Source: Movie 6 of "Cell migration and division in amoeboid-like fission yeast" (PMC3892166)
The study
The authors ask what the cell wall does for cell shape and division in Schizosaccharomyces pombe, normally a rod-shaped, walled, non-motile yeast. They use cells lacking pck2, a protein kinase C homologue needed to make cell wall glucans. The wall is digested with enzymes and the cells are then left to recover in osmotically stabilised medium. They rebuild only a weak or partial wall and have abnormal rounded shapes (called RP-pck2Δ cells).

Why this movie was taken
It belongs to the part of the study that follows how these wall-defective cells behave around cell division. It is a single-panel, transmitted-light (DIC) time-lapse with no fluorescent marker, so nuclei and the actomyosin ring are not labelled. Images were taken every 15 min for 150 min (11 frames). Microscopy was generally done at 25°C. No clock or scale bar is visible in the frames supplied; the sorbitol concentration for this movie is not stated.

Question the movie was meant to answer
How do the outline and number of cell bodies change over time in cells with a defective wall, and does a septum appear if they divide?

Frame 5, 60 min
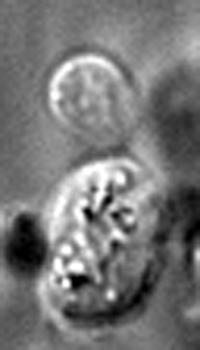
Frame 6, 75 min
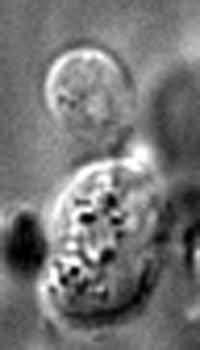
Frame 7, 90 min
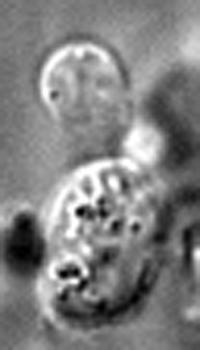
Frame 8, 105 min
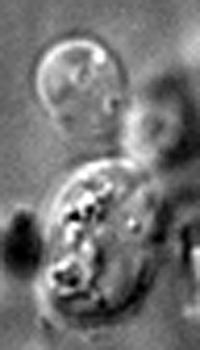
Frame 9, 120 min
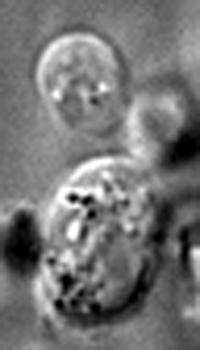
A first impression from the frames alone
Both bodies may leave through one reused exit rather than two weak patches. Seen: the first outgrowth tapers toward the parent's upper shoulder at 60 min. The new knob appears at about that place at 75 min, and the second body's stalk-like base points back to it at 120 min. The first body's centre also shifts steadily away from the shoulder as it grows, rather than straight out from the pole. Inference: one persistent wall defect could extrude a body, have its membrane neck seal, and then extrude another. Such a cell would shed bodies serially from a fixed site, unlike normal medial division. The notes treat the exits as two separate weak patches. The neck itself is not resolved.

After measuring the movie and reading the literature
Two buds from one shoulder, exit unresolved
In one movie, a weak-walled fission yeast cell appears to push out two bodies in turn near the same shoulder, but the images cannot show whether they used one hole in the wall or two holes about a micrometre apart.

The test this idea needs, a view of the wall gap and both necks in three dimensions, cannot be run on this movie: one unlabelled plane, every 15 min. What follows is one cell with two outgrowths.

Fission yeast with a faulty wall push cytoplasm out through weak spots, and the extruded part can pinch off without a septum. The first reader asked whether both bodies of this cell left by one exit.

Seen: the first body moves up and left, its centre going from (114,130) to (88,94) px between 15 and 60 min. Its track extended back to the parent top lands at x about 139-140, or 134-146 after drift correction. The second body appears at 75 min with its peak at x=140 and keeps its root at 133-140. A faint patch lay at or near that place from 15 min and brightened. These facts favour a shared exit.

Against it, the parent's bright rim carries a notch in 10 of 10 frames from 15 min on, 21-26 px left of the patch or knob midpoint, roughly 1.0-1.4 µm by the figure's bar. If the notch marks the first exit, there were two neighbouring openings. No neck from the first body to the knob site is resolved.

Against leaning on the notch: at 0 min the rim is near saturation, so its absence then is weak evidence. Between 15 and 60 min notch and patch move 9-10 px left while the parent is registered as moving only about 2-4 px, so they may be partly optical. Back-projection also fails if the dark neighbour pushed the first body aside.

In three other parents two exits could be compared by eye, and the sites differed in 3 of 3: Fig. 3B, Fig. 6 and Movie 4. Reuse was seen in 0 of 5 other movies opened, of which only Movie 4 allowed the comparison. None was made to test this.

The source paper already reports the core event: two consecutive protrusions separating from this mother, by extrusion through a wall hole with ring-independent pinching. It does not compare exit positions. Wall-damaged bacteria show related puncture, extrusion and scission. Only the reuse question is left as new.

My judgement for this one cell: neighbouring openings or one broad weak shoulder, about 50%; true reuse of one hole, about 25%; the rest is leftover neck, the neighbour, or undecided. Wall state, pressure as cause and neck sealing are untested here. Membrane and glucan markers with z-stacks every 1-2 min would decide.

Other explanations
(a) One persistent hole reused after the neck sealed, about 25%. For: back-projection meets the knob site; a patch there from 15 min strengthens. Against: no neck resolved; the notch is offset; body 1 could have been pushed left by the neighbour, which would void the straight back-projection; 0 of 3 comparable parents reuse a site.
(b) Body 2 arises from leftover neck of body 1, or is a second lobe present from the start, about 10%. For: faint patch from 15 min. Against: at 75 min the knob is about 85 px from body 1's centre, whose radius is about 40 px, and it merges with the parent rim; a thin unseen stalk is not excluded.
(c) Body 2 comes from the out-of-focus right-hand neighbour, about 8%. For: it overlaps that neighbour in projection. Against: its root stays at the parent rim, x 133-140, and the authors assign both protrusions to the mother.
(d) Something else, or not decidable, about 7%.

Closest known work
Nearest: PMC3892166 (source, opened): same cell, serial protrusions, pinching at the neck of a wall hole. Left as new: only the untested question whether the second body reuses the first hole. PMC9981463 (opened by passages): Listeria and Enterococcus membranes extrude through local wall punctures and pinch off; bacteria, and no repeated emission from one hole in the passages read. PMC4244569 (opened by passages): L-form blebbing and spontaneous scission without the FtsZ division machinery; no fixed exit in the passages read. PMC5532237 (not opened; abstract opening only): cell geometry predicts bleb sites in Dictyostelium; no wall hole.

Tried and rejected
Phase correlation for drift gave inconsistent shifts between regions; template matching was used instead, good only to several px and poor at frame 4. Parent-outline fitting and dynamic-programming rim tracing jumped to vacuoles and were not used for conclusions. Back-projection alone cannot decide: its interval is 10-20 px wide, about the notch-to-knob spacing, and it assumes straight motion. Seven literature searches showed no report of same-hole reuse in yeast in the titles and abstract openings returned; a limited search, so no claim that none exists.

